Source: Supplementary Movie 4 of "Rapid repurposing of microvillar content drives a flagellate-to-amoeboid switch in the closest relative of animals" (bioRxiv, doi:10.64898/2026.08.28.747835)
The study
S. rosetta, a single-celled relative of animals, was already known to change from a flagellated swimmer to an amoeboid form when squeezed in a thin space. The authors study the signalling and the cytoskeleton involved in this switch, using live imaging, drugs and electron microscopy.

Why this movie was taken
It belongs to the tests of calcium signalling. Ionomycin, a drug used to raise calcium inside cells, is added to the medium of unconfined cells. The cells are a transgenic strain expressing the calcium sensor RGECO (brighter when calcium rises). Left panel: transmitted light. Right panel: RGECO fluorescence, in grey. The cultures are grown with prey bacteria (Echinicola pacifica). The label "Ionomycin added" marks frames after addition. The printed clock runs from 57 to 165 s over 37 frames, which fits about 3 s per frame. Scale bar 10 µm. The ionomycin dose for this movie is not stated.

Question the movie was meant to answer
Does ionomycin change the calcium signal or the appearance of the cells, and if so, when and in which cells?

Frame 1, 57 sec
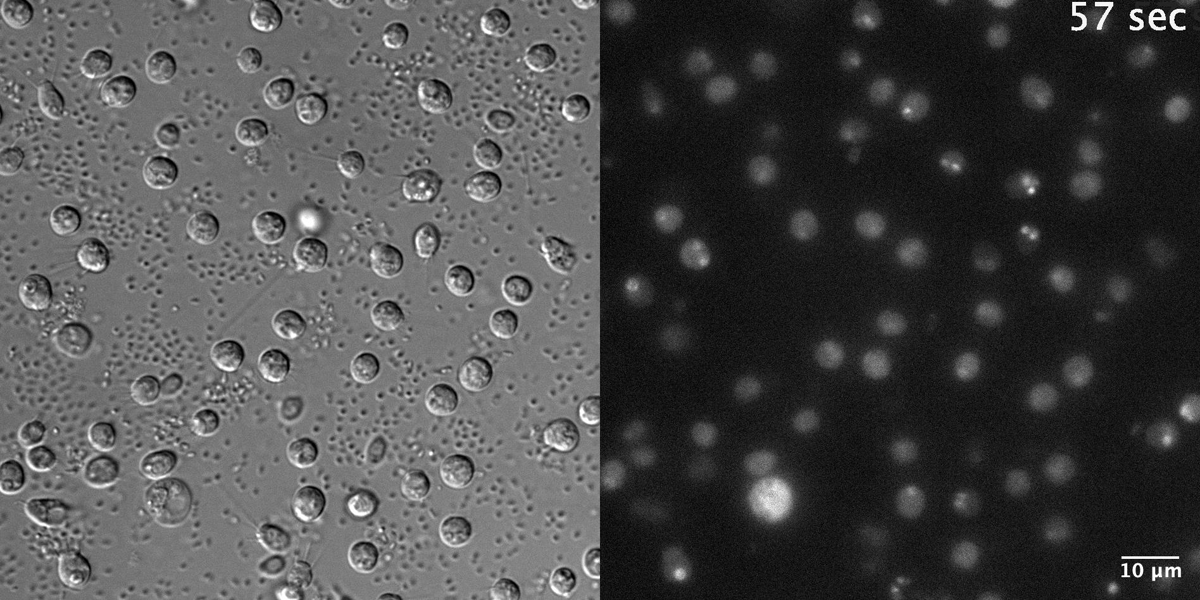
These Salpingoeca rosetta cells are resting at low calcium, before ionomycin: the "Ionomycin added" label is absent, and nearly every cell carries a dim, even RGECO signal. Each cell is a rounded body about 5 µm across. In this species, a single apical flagellum normally drives water past a collar of actin-filled microvilli, which traps bacteria for engulfment. A few cells here show thin processes that are probably flagella or collar microvilli, and the small dark specks between cells are mostly prey bacteria.

Eukaryotic cells generally hold cytosolic calcium far below the outside level by pumping it out or into stores, so a small influx can act as a strong signal, including to actomyosin. Ionomycin carries calcium across membranes and bypasses the cell's own channels. The test is therefore whether raising calcium, without squeezing, changes these cells' form.

Differences in baseline between cells may reflect sensor expression or focus as much as calcium. Small bright spots inside some cells are probably food vacuoles or sensor held in compartments. One cell is already very bright, and it is swollen to about 8 µm with its granular contents pushed to one side; it is probably damaged and flooded with calcium, so it is a poor guide to the drug response.

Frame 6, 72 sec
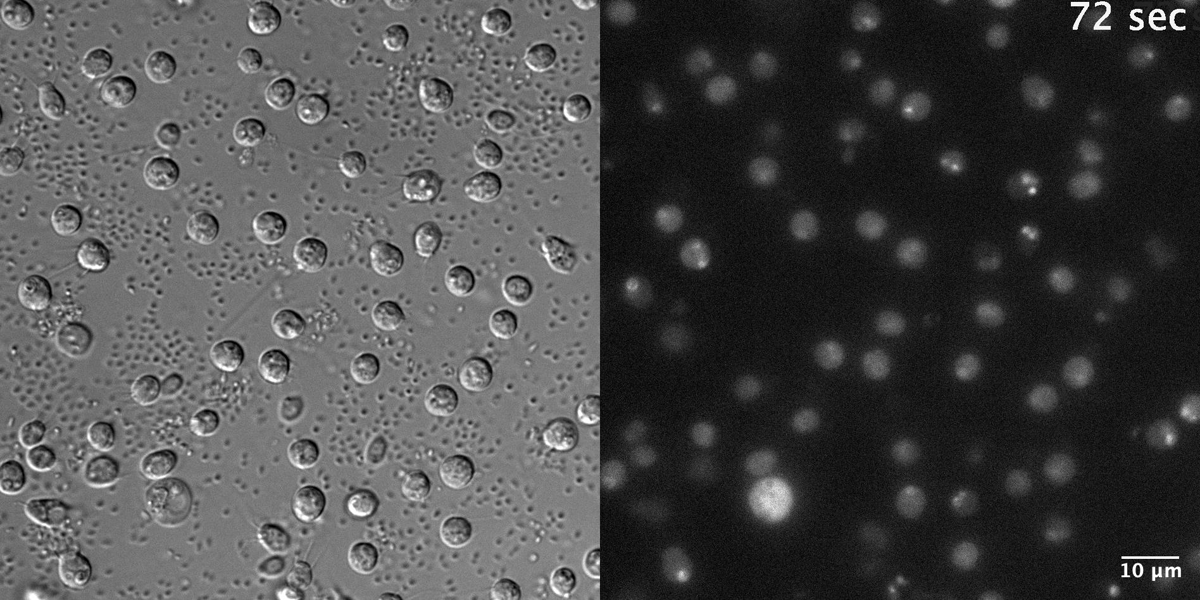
The cells hold their resting calcium steady over these 15 seconds, still without ionomycin. RGECO stays dim and even from cell to cell, and no cell flashes or passes a wave to a neighbour. This suggests that the pumps and stores are balancing whatever calcium leaks in, although transients shorter than the roughly 3 s between frames could be missed. The bodies keep their rounded outlines and positions, with no blebs or other amoeboid protrusions, so this is a stable baseline for judging the drug.

At least one cell is probably swimming above the settled ones: an out-of-focus body changes place between frames, at times with a faint RGECO haze around it. That haze is light from the passing cell, not a calcium rise in the cells beneath.

The swollen cell remains bright and does not recover, which fits lasting damage better than a brief calcium signal. The bright internal spots also persist, as expected for sensor or food held in compartments.

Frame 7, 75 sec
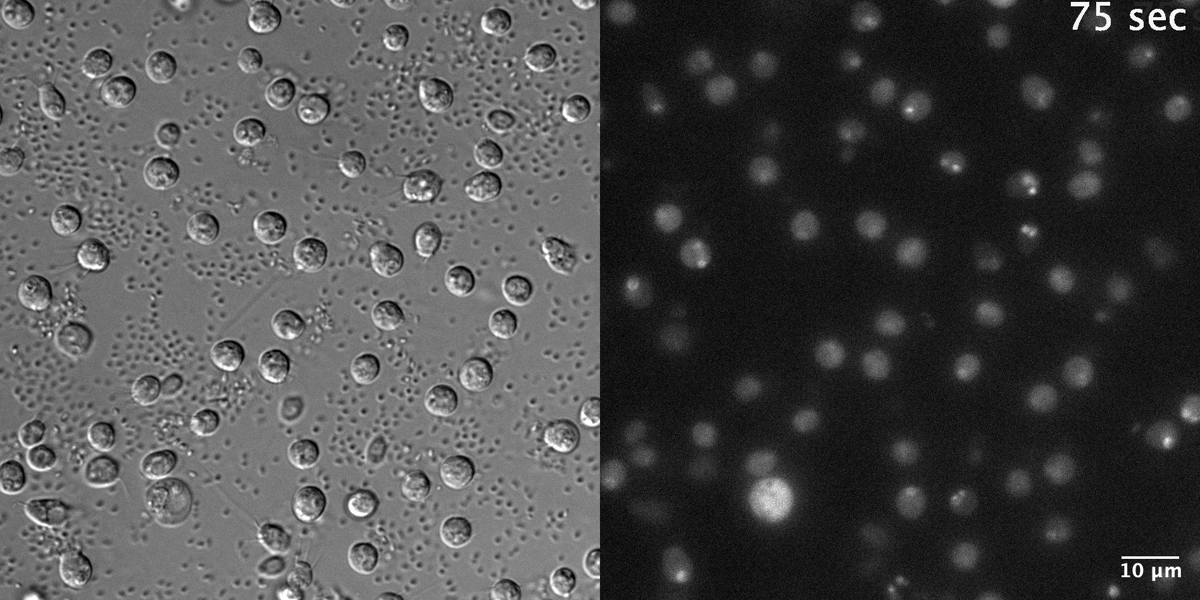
The cells did not visibly change over these 3 seconds: they are still at resting calcium, with no ionomycin label yet. RGECO stays dim in the same cells, and the small differences between the two frames are no larger than the usual flicker. The bodies keep their rounded outlines without blebs, so neither a calcium rise nor a shape change has begun.

The bright internal spots stay in the same parts of their cells, which supports sensor or food held in compartments over brief cytosolic calcium signals. Near the swollen cell, a neighbour's thin process shows more clearly than before. It is probably a flagellum moving into focus, which would mean that at least some settled cells keep this swimmer structure, but one frame cannot show whether it is beating.

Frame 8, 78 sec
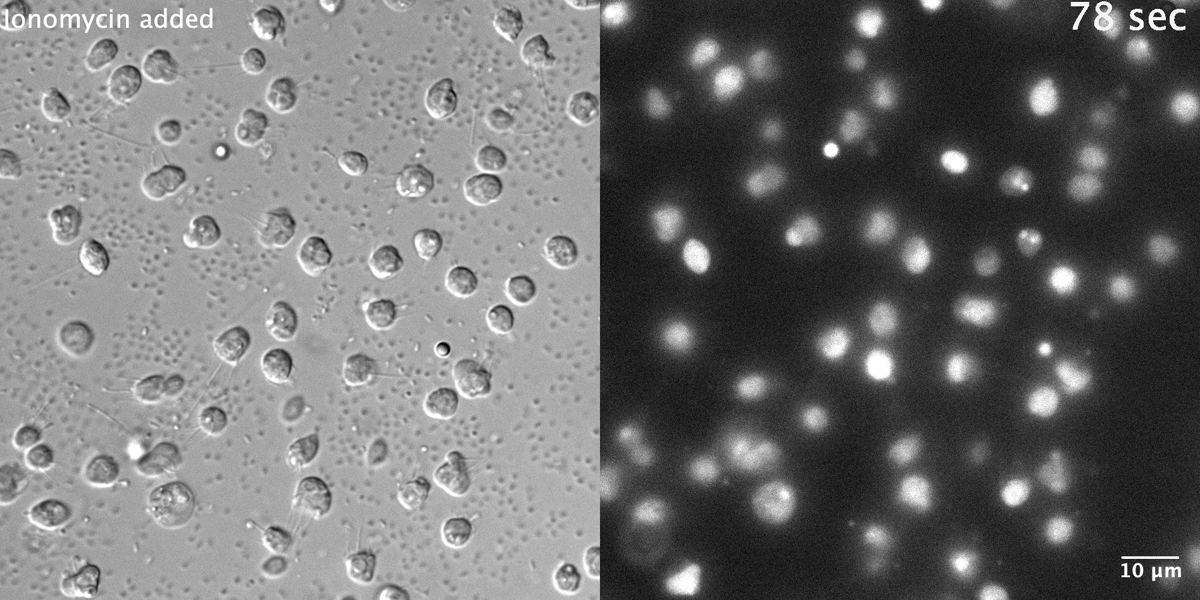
Ionomycin has now raised calcium in nearly all the cells, and many are blebbing by the first labelled frame. RGECO in the in-focus cells rises to a median of about 2.4 times its resting level, in cells that do not touch, as expected if the drug carries calcium into each one rather than a signal spreading between them. The rise is uneven, perhaps reflecting sensor level, focus or drug entry.

Many bodies now carry rounded lobes and bulges or are elongated, while others stay nearly round. The lobes look like blebs, which calcium-driven actomyosin contraction could squeeze out, although no marker here reports actin or myosin. Membrane damage could also bulge a cell, so blebbing is not yet proof of a complete amoeboid switch. Collar microvilli and flagella are still out and show on more cells; some cells were probably tipped by the addition, which shifted bodies by under a micrometre or so, and tipping may exaggerate the elongation. Because both changes appear in one interval, their order is unresolved.

The swollen cell does not brighten further and dims slightly, as expected if its sensor was already near saturation and a little leaks or moves out of focus. The new small bright spheres are probably drug droplets or debris, not responding cells.

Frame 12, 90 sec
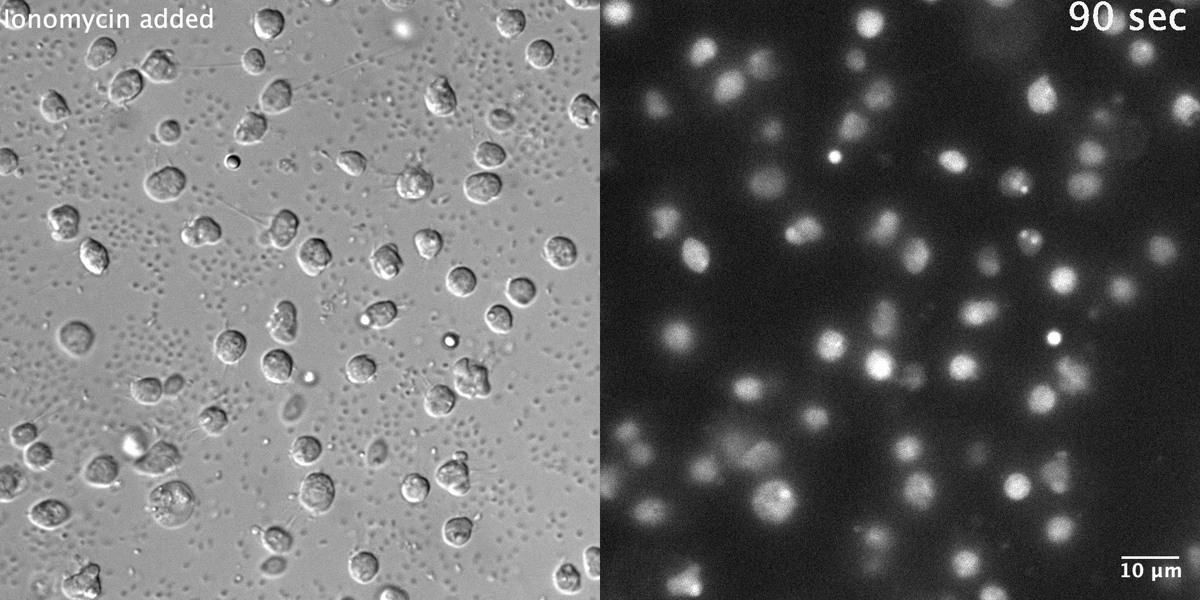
The cells are retracting their collars while calcium, still high, is already past its peak. RGECO in most cells has slipped from about 2.4 to 2.0 times resting over these 12 seconds, so nearly a third of the rise is gone. The swollen bright cell fades only a few per cent in the same time, so bleaching alone is unlikely to explain this. Calcium pumps and stores, or a slowing influx, probably account for much of it.

Several cells draw in their collar microvilli in place. One cell's processes, about 5 µm long at 78 seconds, dwindle to faint nubs by 90 while its angular body rounds up in focus, and a larger neighbour's collar also shortens. Staying in focus favours retraction over tilting, and calcium can drive both actomyosin contraction and actin breakdown. Shedding of some processes is not excluded. A flagellum-like process persists on at least one cell, so the collar and flagellum need not be lost together.

The response is not uniform: some cells round up early, while a few stay lobed or become more deeply notched, as expected of blebs. None crawls.

One tiny bright sphere drifts away from and back to a cell, so its glow is not a local calcium rise.

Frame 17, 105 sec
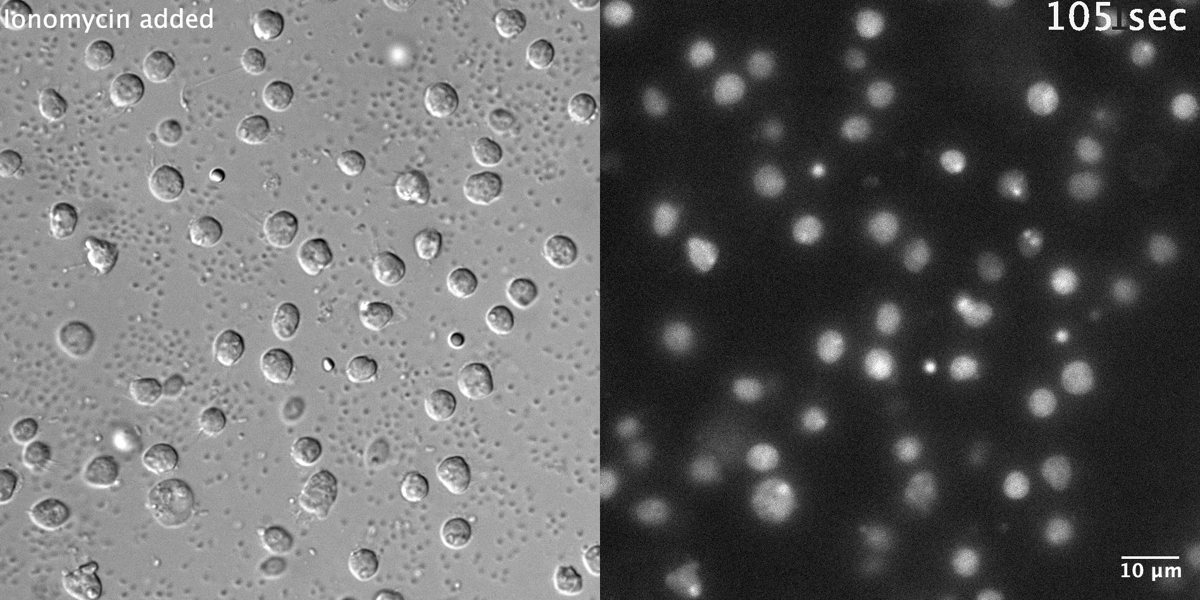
The cells are reabsorbing their blebs as calcium declines from its peak, so rounding is spreading to cells that had kept irregular shapes. A two-lobed cell merges into one body over about 9 seconds, and a deeply notched one smooths into a near-sphere by the end. The share of clearly elongated cells falls from nearly 40% just after addition to about 22%, similar to the resting cells. RGECO is still about 1.9 times resting, so the lobes disappear before calcium has returned to baseline, though not while it is constant. It fills the rounded cells fairly evenly, which argues against large-scale sensor loss. Cortical tension probably pulls the lobes in; swelling is less likely as a general cause, because the projected bodies do not enlarge.

The timing differs between cells: one spindle-shaped cell stays smooth until about 96 seconds and then becomes angular and bulging by 99 to 102, and another grows longer and more uneven. These are probably late blebs, but neither cell crawls.

Fewer fine processes remain attached to the rounded cells, and some of those left are short and crumpled, which fits collar retraction. Some flagellum-like threads persist, one with a clump near its tip.

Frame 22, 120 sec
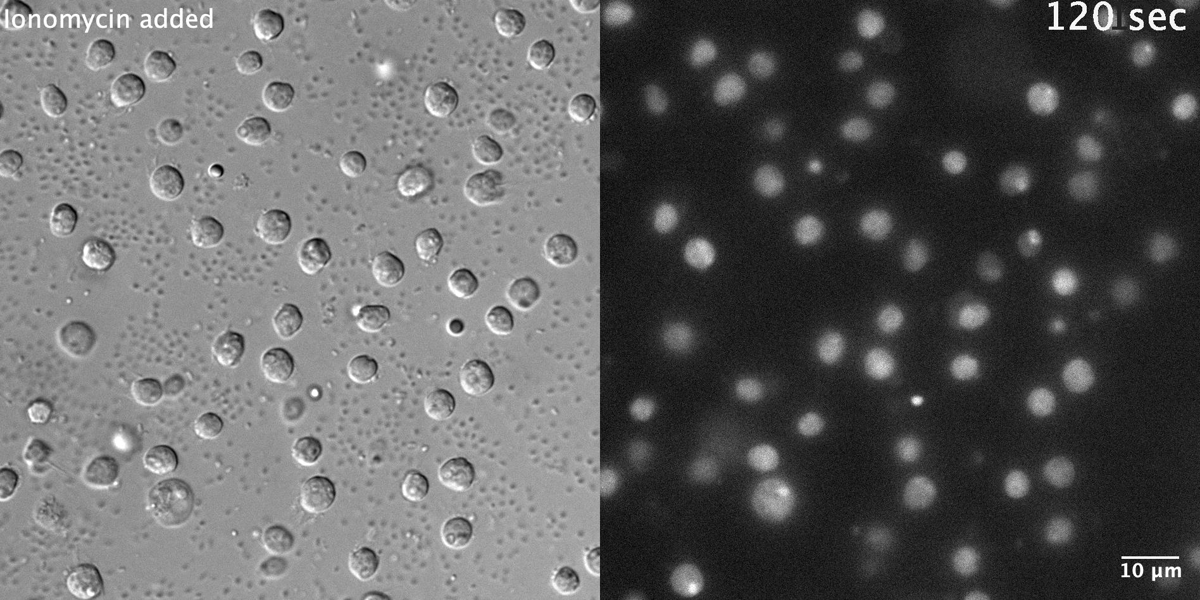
The cells finish most of their blebbing as calcium keeps falling, but two have now burst. A dim, out-of-focus oval cell abruptly loses its outline and more than half its RGECO between 105 and 108 seconds. Then, near the swollen cell, a rounded cell in better focus looks dimmer at 117 while its body is still whole, and by 120 is a granular ghost with almost no signal. Losing body outline and sensor together points to membrane rupture and leakage rather than calcium recovery, and the earlier dimming suggests that leakage may begin first. Calcium overload, direct ionophore damage or osmotic stress could each be the cause; the second cell does not visibly swell beforehand.

Most neighbours survive, and their RGECO slides gradually from about 1.9 to 1.6 times resting, which fits partial calcium clearance with some bleaching. An angular cell becomes nearly spherical by about 111 seconds, as does an elongated, uneven one, and a strongly lobed cell smooths by about 117. Only about one cell in ten is clearly elongated at 111, fewer than at rest. One previously smooth cell instead turns ragged along one side by 120, perhaps blebbing or beginning to fail. A long flagellum-like thread also disappears, by shedding, retraction or drifting out of focus. Still no cell crawls.

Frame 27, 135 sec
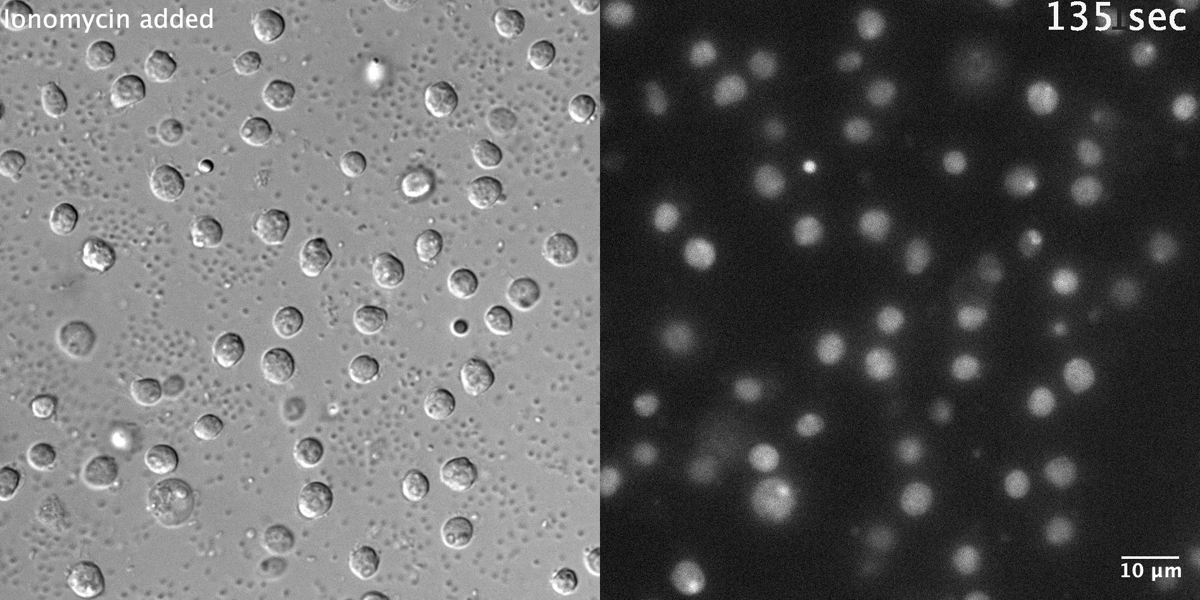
The cells remain mostly rounded while their calcium signal continues a slower decline, and the ragged cell from the last note recovers rather than failing. It is still notched at 123 to 126 seconds, draws in by about 129 and is nearly spherical by 132 apart from a small knob, with its RGECO signal kept and more compact. That fits blebs being pulled back by a working actin cortex, and it shows that a ragged edge here does not necessarily precede lysis. An angular cell near the burst one, which had kept a short collar and a thread, also rounds and loses them from view within the first several seconds.

Rounding is not a fixed end state: a few cells show small points or bulges by 132 to 135 seconds, possibly new blebs. None extends into a sustained protrusion or crawls, so raised calcium is now accompanied by local, short-lived deformation without visible amoeboid movement.

The burst cell remains a dark ghost, and no other cell clearly lyses. RGECO dims a little further in most cells, to about 1.5 times resting, with roughly a third to two fifths of the initial rise left. Calcium removal probably exceeds drug-driven entry by a small margin, although bleaching may contribute.

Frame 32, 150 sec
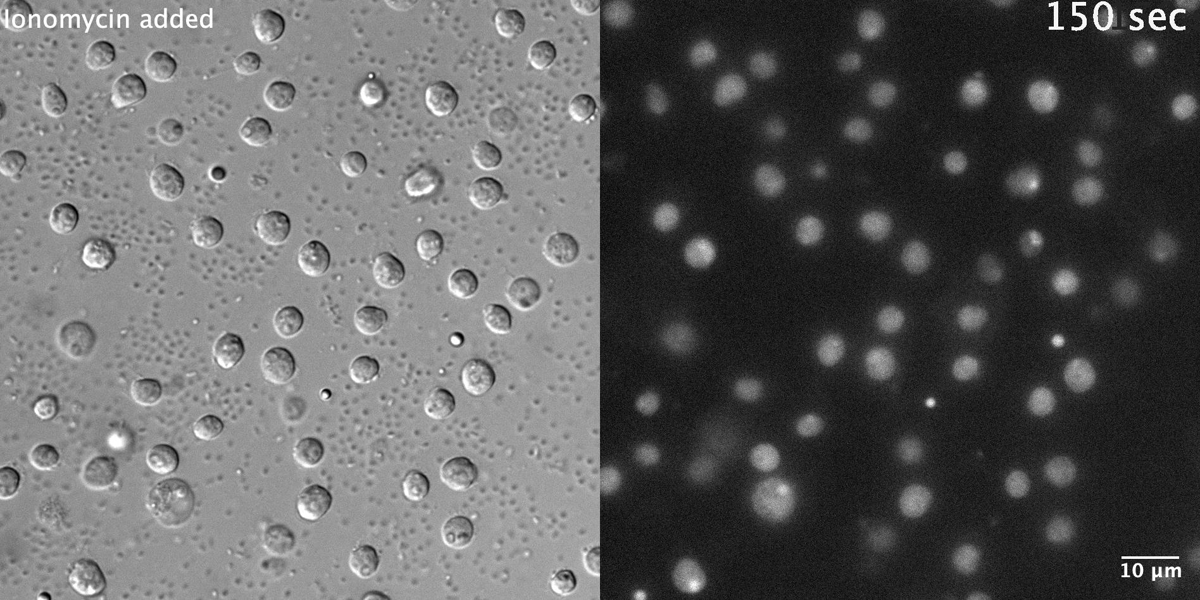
The cells settle into near-spheres as their calcium signal drifts lower, but another dim cell is lost. An out-of-focus cell touching a rounded neighbour loses RGECO by 147 seconds and its outline by 150, leaving only a faint patch. The abrupt loss in place fits rupture better than slow drift, though its poor focus makes this less certain than the earlier ghost. The neighbour it touched stays whole, so lysis does not spread by contact here. No in-focus cell lyses.

RGECO in the survivors slips by about another 5%, to roughly 1.4 times resting, so recovery has slowed. One pointed cell draws in its tip over roughly 6 to 9 seconds, and its elongated RGECO profile becomes round; several neighbours lose small points too. The possible new blebs of the last note were therefore mostly short-lived, and cortical tension is a plausible cause.

One out-of-focus cell stands out against this trend, becoming longer and more uneven by about 141 seconds and staying so. It may be deforming or simply tilting, and it does not crawl.

Another cell seems to brighten sharply, but its RGECO haze condenses into a compact body as its outline sharpens, so it is settling into focus already bright rather than starting a new calcium rise. The small spheres likewise change with focus as they drift.

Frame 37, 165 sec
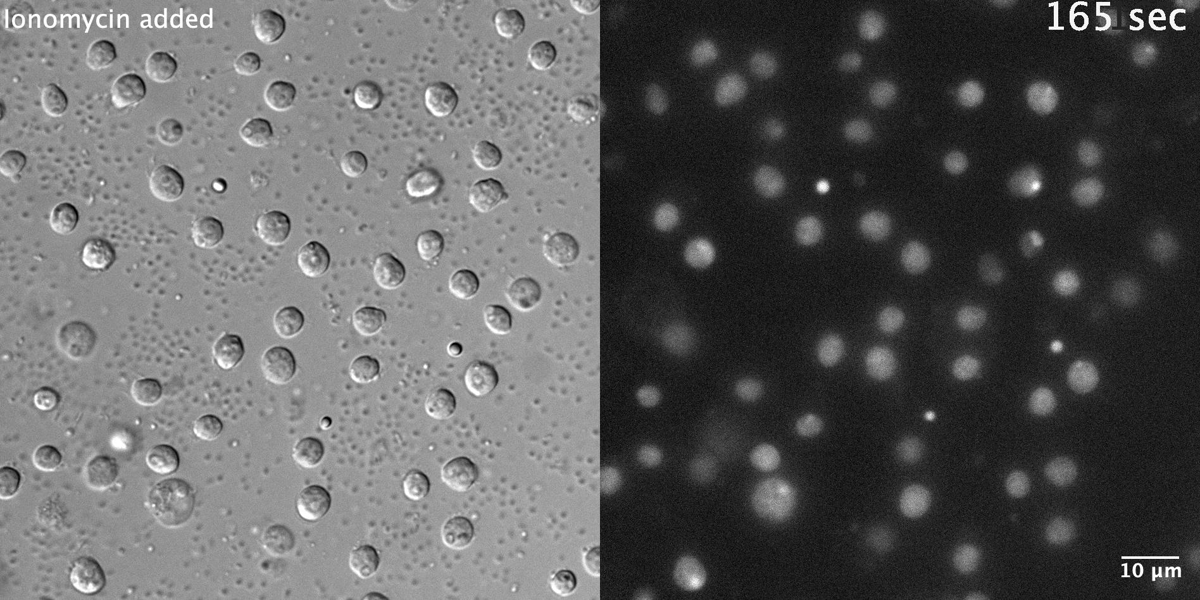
The calcium response is now largely spent in the surviving cells, while a few others burst. Two dim, out-of-focus cells collapse to faint granular remnants by 153 seconds, losing what RGECO they had. A bright cell at the edge of the field keeps a compact signal through 162 seconds, then by 165 has lost it and become a ragged remnant in the same place. Losing body and sensor together within about 3 seconds points to membrane rupture, not calcium pumping or drift. The scattered, late timing could reflect cumulative stress from calcium load, the ionophore or osmotic swelling, and a smooth, bright cell is not necessarily a stable one.

In the survivors, RGECO has slipped to about 1.3 times resting, with roughly a quarter of the initial rise left. Recovery is therefore partial and gradual: about three quarters of well-tracked cells remain at least 20% above baseline. Bleaching may make it look more complete than it is, since the swollen bright cell has also faded by about a quarter since addition.

Most cells stay near-spherical; one keeps a small bump and another a notch, perhaps minor blebs, but no cell crawls. Over this movie, ionomycin gives a calcium pulse that decays over more than a minute, with brief blebbing and collar retraction, then rounding and occasional death.

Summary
Salpingoeca rosetta cells keep cytosolic calcium low with pumps and stores, so a small influx can signal to actomyosin. From 57 to 75 s, dim, steady RGECO and rounded bodies show a resting population, apart from one swollen, bright, probably damaged cell. By 78 s, the first labelled frame, RGECO has risen about 2.4-fold in nearly all in-focus cells, including isolated ones, as expected if ionomycin carries calcium into each cell directly. Many cells bleb or become elongated in the same interval.

RGECO then declines steadily, to about 2.0 times resting at 90 s, 1.6 at 120 s and 1.3 at 165 s, so the response is a pulse with slow, incomplete recovery. Collar microvilli shorten on several cells by 90 s. Most blebs are reabsorbed by about 111 s, before calcium reaches baseline, and cells do not visibly enlarge as they round. A few new bulges near 135 s mostly vanish by 150 s. Two cells clearly burst, at 117–120 s and 162–165 s, and about four dim, out-of-focus cells are probably lost in the same way, at about 108, 150 and 153 s (two). None of the survivors visibly crawls.

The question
The movie answers clearly for calcium and largely for appearance. RGECO rises in nearly every visible cell between 75 and 78 s, to varying degrees, then decays; about three quarters of well-tracked cells are still at least 20% above baseline at 165 s. Many cells, but not all, bleb by 78 s, retract collars, then round up; comparing 75, 78, 90, 111 and 165 s shows this. Calcium and shape change within one interval, so their order is unresolved. Addition also moved cells slightly, and there is no vehicle control here. However, in the paper's other ionomycin movie of unconfined cells, bodies stay round for several seconds after addition before blebbing, so flow alone is an unlikely cause. Blebbing and collar loss fit steps of the amoeboid switch, but these 87 s show no crawling, and actin and myosin are not labelled.

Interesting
First, cells sharing a calcium rise differ in when and how much they bleb, and blebs end while RGECO is falling but still raised. Blebbing may depend on a calcium threshold, the rate of rise or cortical state; I am moderately sure of the mismatch, but not its cause. Faster imaging with RGECO and an actin or myosin marker, plus myosin inhibition and a vehicle control, would test this.

Second, how much of the RGECO decline is calcium clearance? Resting cells do not fade over 18 s, but the swollen bright cell fades by about a quarter after addition, so bleaching or leakage probably contributes. A calcium-insensitive reference colour, or a second calcium challenge at the end, would separate these.

Third, several cells lose body and sensor abruptly. Rupture is likely, but whether calcium overload, ionophore damage or swelling causes it is unknown. A membrane-impermeant dye, a dose series, calcium-free medium and osmotic support could separate these.

Fourth, collar microvilli shorten in place while some flagellum-like threads persist. I am fairly confident of collar retraction in a few cells, but not of the flagellum's fate. Membrane and tubulin labels in tethered cells, imaged in three dimensions, would distinguish retraction, shedding and tilting.

